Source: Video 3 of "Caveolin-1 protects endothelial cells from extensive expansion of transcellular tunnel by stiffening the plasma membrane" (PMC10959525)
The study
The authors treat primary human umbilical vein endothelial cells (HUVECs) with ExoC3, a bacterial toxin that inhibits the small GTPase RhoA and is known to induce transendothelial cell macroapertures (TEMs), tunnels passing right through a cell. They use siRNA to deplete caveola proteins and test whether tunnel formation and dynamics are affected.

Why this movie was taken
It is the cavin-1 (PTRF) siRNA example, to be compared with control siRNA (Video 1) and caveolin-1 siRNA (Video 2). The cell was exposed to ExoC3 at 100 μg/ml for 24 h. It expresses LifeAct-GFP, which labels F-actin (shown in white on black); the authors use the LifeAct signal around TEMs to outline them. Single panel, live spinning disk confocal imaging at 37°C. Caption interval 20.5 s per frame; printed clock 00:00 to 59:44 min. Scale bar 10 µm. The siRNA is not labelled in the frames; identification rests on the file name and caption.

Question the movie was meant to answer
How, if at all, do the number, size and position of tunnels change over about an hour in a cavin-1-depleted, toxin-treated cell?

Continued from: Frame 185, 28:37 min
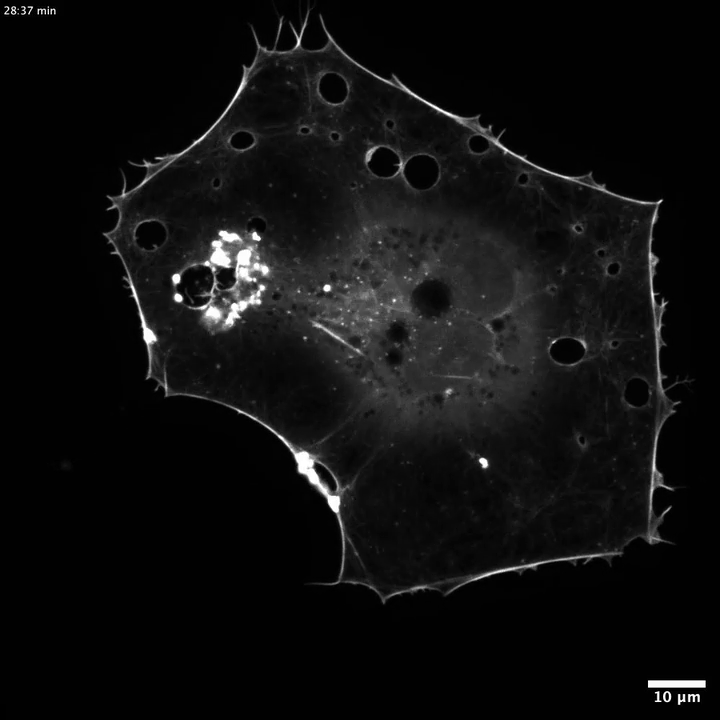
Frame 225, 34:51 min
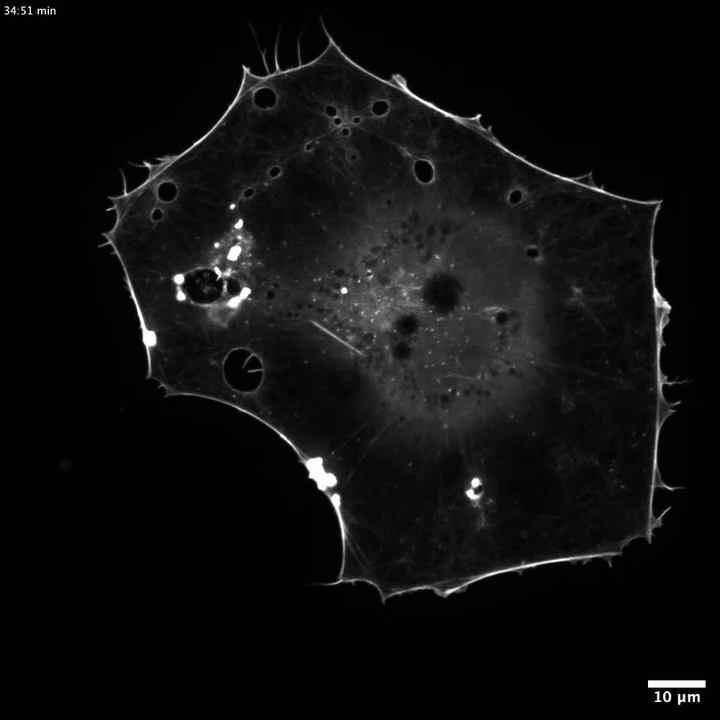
The cell now closes more tunnels than it opens, leaving its right and lower periphery almost intact. The 6 µm tunnel right of the nucleus shrinks without an obvious sheet and is gone by 33:36, and a new one of about 6.5 µm above it narrows to roughly 2 µm. The perinuclear pair splits: the tunnel with the actin crescent seals, while its neighbour shrinks to about 4 µm. With no large burst following, these closures weaken the proposed closure-then-opening cycle.

The giant opening narrows to a slit and seals by 29:52 as its inner margin meets the strand, leaving dense actin at the cell edge. Between 31:06 and 31:25 a nearly rimless tunnel about 7–8 µm wide opens below the clumps, and its edge is scalloped by 31:44. Its rim smooths, but actin spikes persist, probably tethers or stalled protrusions.

The clumps lose much of their actin without sealing the adjoining tunnel. At the weak spot, actin swells into a horseshoe around a small dark gap, probably another reopening. In the upper arm, small tunnels gather around radiating actin while the margin retracts several micrometres, leaving thin fibres.

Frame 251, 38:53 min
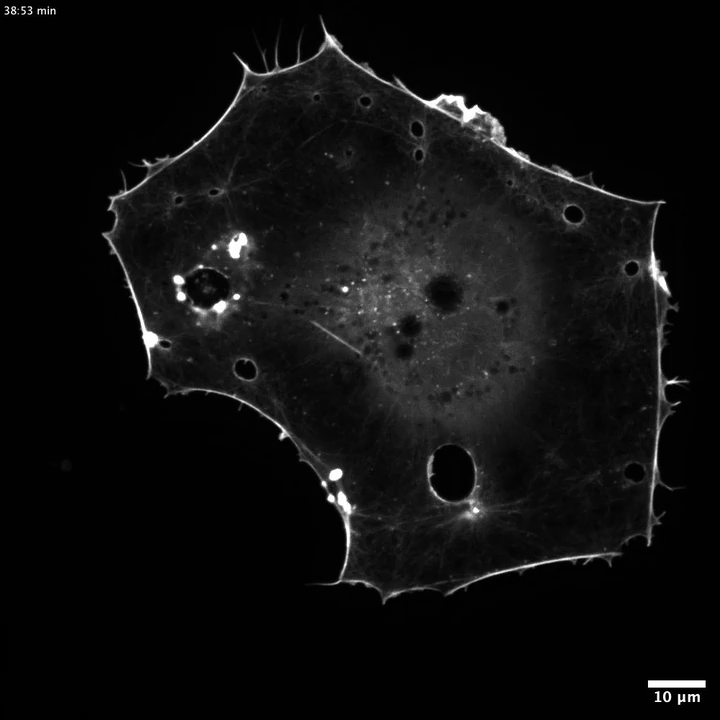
The cell opens another large tunnel beside its old weak spot while older ones seal. The weak spot's horseshoe fills with dense actin by 35:28, disperses by 36:24 to a compact remnant, and a hole about 1 µm wide reopens beside that by 36:43. The adjoining periphery is still intact at 37:01, but 19 s later holds a barely rimmed oval hole about 8 × 10 µm. It gains LifeAct by 38:16 with little further widening, then a thicker patch on one side, perhaps early closure. Opening so soon after dispersal suggests that the whole zone stays thin, though coincidence is possible.

The tunnel below the clumps narrows from about 7 to 4 µm as its spikes shorten instead of spreading into sheets, so relaxed membrane tension or extension too thin to resolve probably closes it. The clump-side tunnel's second lobe disappears beside dense actin, and the upper-arm cluster vanishes.

The recently intact right periphery is perforated again, including by a rimless disc at lower right. The upper-right margin extends a ruffling sheet several micrometres, while dense actin at the giant opening's seal breaks into separate bodies.

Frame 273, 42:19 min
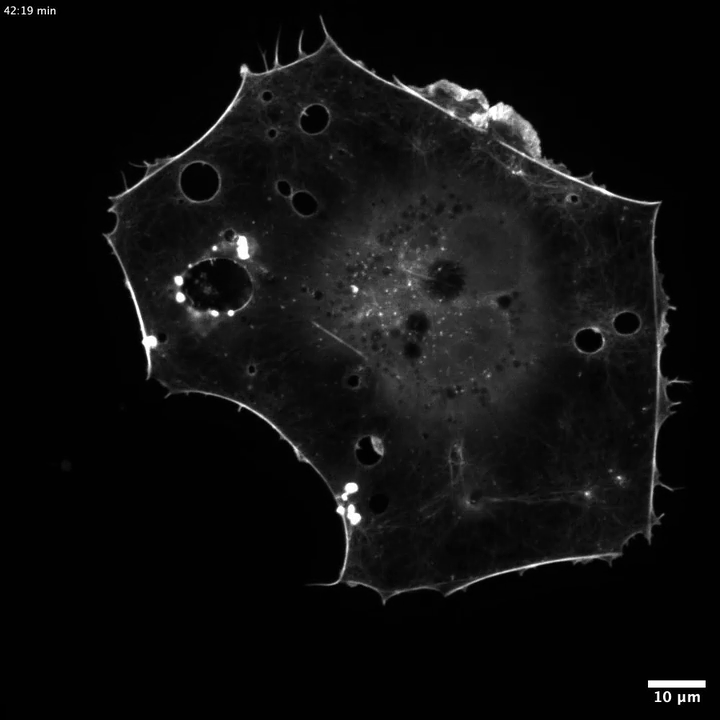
The cell seals its large oval tunnel within about three minutes while opening several others. Dense actin advances from the lower side, next to the old weak spot, from 39:49. It leaves a small upper gap at 41:04 and little or no opening by 41:41, then fades to sparse filaments by 42:19, supporting the early-closure reading. Proximity to the weak spot's existing actin probably helped nucleate this asymmetric sheet. A tiny dark centre there may be another reopening.

Right of the nucleus, a rimless disc at 39:31 becomes a rimmed tunnel about 6 µm wide, then narrows as its rim thickens and a neighbour opens. New tunnels of 5–7 µm also perforate the upper left. The clump-side tunnel widens from about 8 to 12 µm, so rim-associated actin clumps do not prevent expansion. At lower left, a tunnel that first appears as a rimless disc at 40:45 already holds a sheet by 42:19, while another rimless disc appears below it.

The upper-right margin remodels its ruffles into two broad lamellipodial lobes, confirming that protrusion persists.

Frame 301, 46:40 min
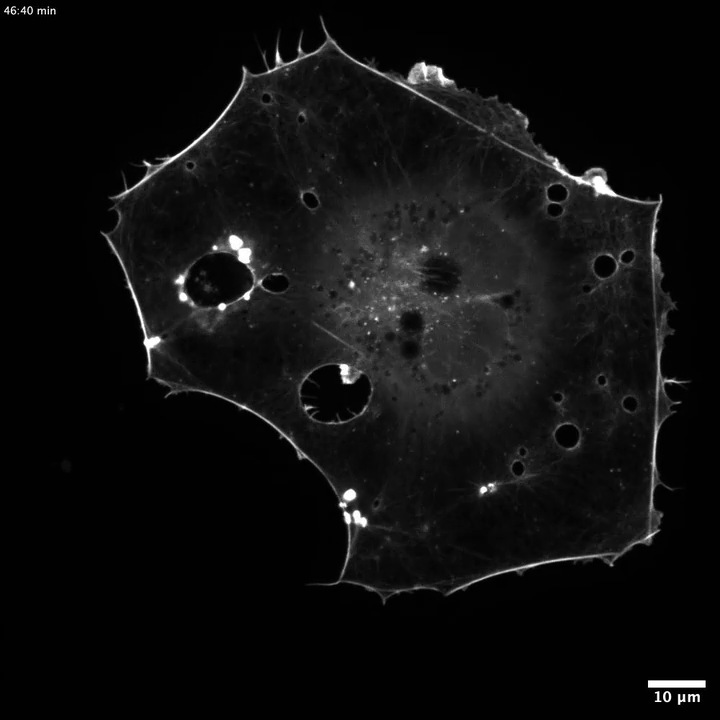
The cell opens one of its largest tunnels right beside a small one it was sealing. Next to the perinuclear region, actin invades a roughly 2 µm hole by 42:56 and all but fills it by 43:33. At 43:52 a rimless hole about 9–10 µm wide lies directly beside that seal; by 44:10 it has spread to about 12 µm, with the dense closing actin left on its margin. This supports the weak-spot idea, although the thin cytoplasm next to the seal, rather than the seal itself, seems to give way. Spikes across the lower rim may be tethers left by fast retraction; once the LifeAct rim forms, the tunnel slowly narrows. Just below, a sheet fills the lower-left tunnel by 43:52.

The old weak spot did reopen, to about 4 µm, then filled again by about 44:10. Older upper-left tunnels shrink from about 7 and 5 µm to roughly 1.5 µm, while a sheet seals one of the right-hand pair. New openings now crowd the right periphery, so lost openings may again have raised tension.

The upper-right lamellipodium loses most of its bright ruffles but keeps a thin sheet beyond the cortical cable, while fresh ruffles form farther along the margin.

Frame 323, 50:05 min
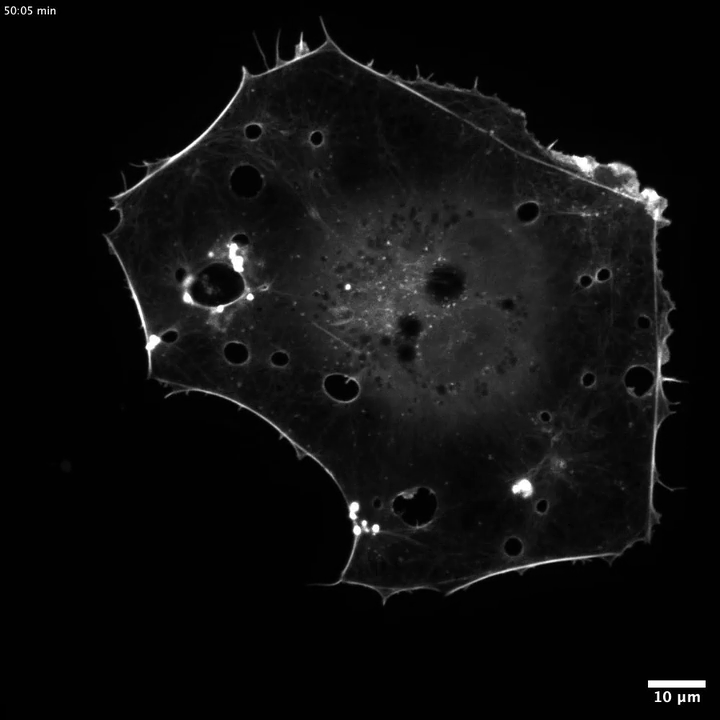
The cell shrinks its largest recent tunnel while opening many replacements. The tunnel beside the perinuclear region falls from about 12 to 6 µm, rounding as its spikes shorten and its leftover actin patch dwindles. No broad sheet crosses the gap, so relaxed membrane tension or extension too thin to see probably drives this. The clump-side tunnel narrows from about 12 to 10 µm, and its neighbour all but seals.

A barely rimmed hole about 5 µm wide appears at 49:09 beside the giant opening's seal and spreads to a ragged 8 µm within 19 s, then gains LifeAct and an inward actin patch. It spreads mainly to one side, so its outline could reflect merging holes or uneven rim assembly. More tunnels open at upper left, below the clumps and near the right margin.

The upper-right pair closes by 48:51, leaving actin puncta, while a 5 µm tunnel opens about 6 µm nearer the nucleus. Nearby ruffling travels along the margin toward the corner, so strong protrusion persists despite the RhoA-inactivating toxin.

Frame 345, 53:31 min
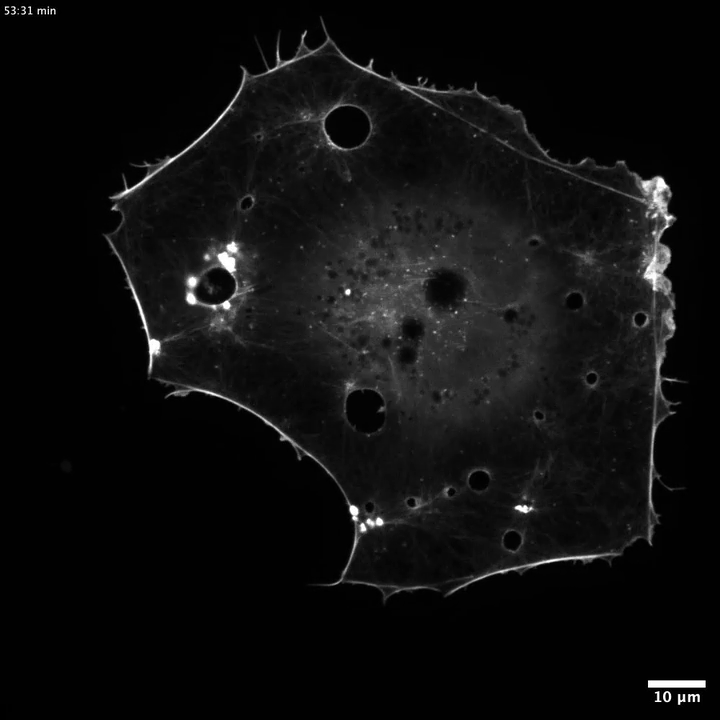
The cell opens two large tunnels while sealing or narrowing most older ones. In the upper periphery, a rimless disc about 9 µm wide appears by 50:43. It gains a LifeAct rim by 51:01, reaches about 10 µm, then narrows smoothly to 8 µm, again fitting fast, tension-driven opening followed by rim resistance.

The tunnel beside the perinuclear region shrinks from about 6 to 2 µm by 52:16. At 52:34 a rimless hole about 5.5 µm wide opens next to it, while the remnant is still visible, and widens to about 7 µm as the remnant seals. This refines the weak-spot idea: the vulnerable part may be the thin zone around a closing tunnel rather than the seal itself.

Near the right margin, a sheet crosses a 5 µm tunnel mostly after 51:39 and seals it by 53:31. The ragged hole by the giant opening's seal falls from about 8 to 2 µm, as smaller tunnels open nearby. The clump-side tunnel narrows to about 7 µm. Ruffling rounds the upper-right corner and spreads down the right margin.

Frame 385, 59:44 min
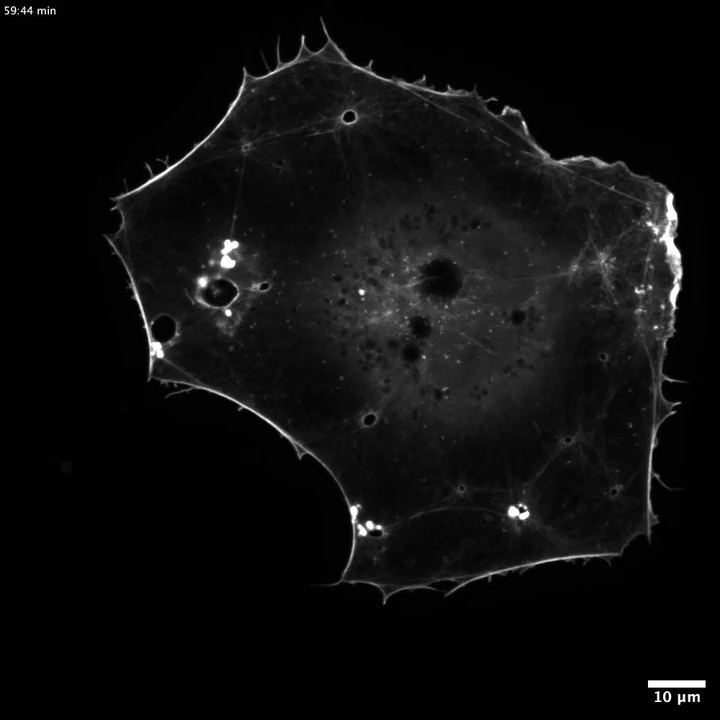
The cell ends the hour closing tunnels faster than it opens or enlarges new ones. The upper tunnel shrinks smoothly from about 8 to 2.5 µm with no sheet, and a tunnel of about 5–6 µm beside it, first seen rimless at 54:45, falls to about 1 µm. Relaxed membrane tension or extension too thin to see probably drives both.

By contrast, a dense actin sheet enters the perinuclear tunnel by 55:23 and crosses almost half of it by 56:19, then disperses by 57:14. The hole it leaves, about 4 µm wide, narrows to roughly 2 µm without a sheet, so closure can start by protrusion and finish more passively. The right-hand tunnels seal and bright actin there spreads into a star-shaped network, perhaps reusing closure actin.

Nucleation persists: a barely rimmed disc appears at the left margin at 59:25 and is rimmed, about 4.5 µm wide, by 59:44. Small gaps also adjoin actin remnants at the giant opening's seal and, probably, the old weak spot. The right lamellipodium advances 1–2 µm as the cable behind it fades.

About a dozen tunnels remain, fewer than the roughly 20 at the start and mostly under 2 µm. Attributing this to cavin-1 loss requires the control cells.

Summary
Treated with a RhoA-inactivating toxin, this HUVEC is broad, thin and largely free of stress fibres. In other work, such thinning brings the apical and basal membranes together; they fuse, and membrane tension widens the tunnel until an actin cable stiffens its rim (PMC5490010). Here tunnels perforate the thin periphery and largely spare the perinuclear region. Many are nearly rimless when first seen, already at about 80% or more of their final width, and gain a LifeAct rim within one to a few frames (06:50–07:28, 50:43–51:01). The cell closes some with dense actin sheets (large lower tunnel by 04:21, oval tunnel by about 41:41) and others smoothly, without a visible sheet. Opening continues at roughly two tunnels a minute for most of the hour. Clusters such as those near 15:52 and 25:30 are no more frequent than chance would give, so no cycle holds up. The giant opening narrows as its outer strand recoils, probably through adhesion release, and as its inner margin advances, and it seals by 29:52. Ruffling persists and shifts to the upper-right corner late, so protrusion survives the toxin; nothing here reports RhoA activity itself.

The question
The movie partly answers it. Tunnels with an open width of at least 2 µm average about 13 in the first ten minutes, 11 from 10 to 30 min, 7 from 30 to 40, 9 from 40 to 50 and 6 in the last ten. Counting every small hole by eye gives about 20 at 00:00, 30 at 22:42 and a dozen at 59:44, so any mid-movie rise is in tiny tunnels. Size falls too: combined open area, excluding the giant opening, drops from about 230 to 90 µm² between the first and last ten minutes. The largest tunnel is about 16 µm at 00:00 and 6 µm at 59:44, although 12 µm tunnels still open at 06:50–07:09 and 44:10. Position keeps shifting within the periphery, because a typical tunnel lasts only about four minutes. In the companion single cells, the control's largest tunnel is about 14 µm at the start and few later exceed 8 µm, while the caveolin-1 cell repeatedly carries tunnels of 15–25 µm. One cell per condition, with the control partly out of frame, cannot show what cavin-1 depletion caused.

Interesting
1. The lower site reopened repeatedly (03:44, 06:32, 09:20, 14:37, 42:37), and large holes opened beside closing tunnels at 37:20, 43:52 and 52:34. Across the cell, however, openings follow nearby closures no more often than when the same opening sites are shuffled in time (35 of 133 within 6 µm and 5 min; 39 ± 5 expected). Lasting thin zones therefore fit better than seals that provoke reopening. The test misses the smallest holes; cell-height mapping would help.

2. Closure takes two forms at different speeds. Sheets cross at about 4–6 µm of tunnel width per minute, while sheet-free tunnels shrink at about 1–1.5 µm per minute, and one tunnel did both (55:23–59:44). Earlier work found closure by Arp2/3-driven extensions and a rim cable that does not contract (PMC5490010), so slow closure may reflect relaxed membrane tension or extensions too thin to see. I am confident of the two forms, less so of the forces. Arp2/3 inhibition and a membrane-tension probe would test them.

3. Thin actin bundles radiate from small tunnels and actin remnants by 59:44, some linking them, but few are visible at 00:00. Remnants may seed bundles that stiffen the periphery, or contractility may be partly recovering. My confidence is low, because shrinking tunnels may simply leave bundles behind. Myosin II imaging, a RhoA activity sensor and bundle ablation could separate these.

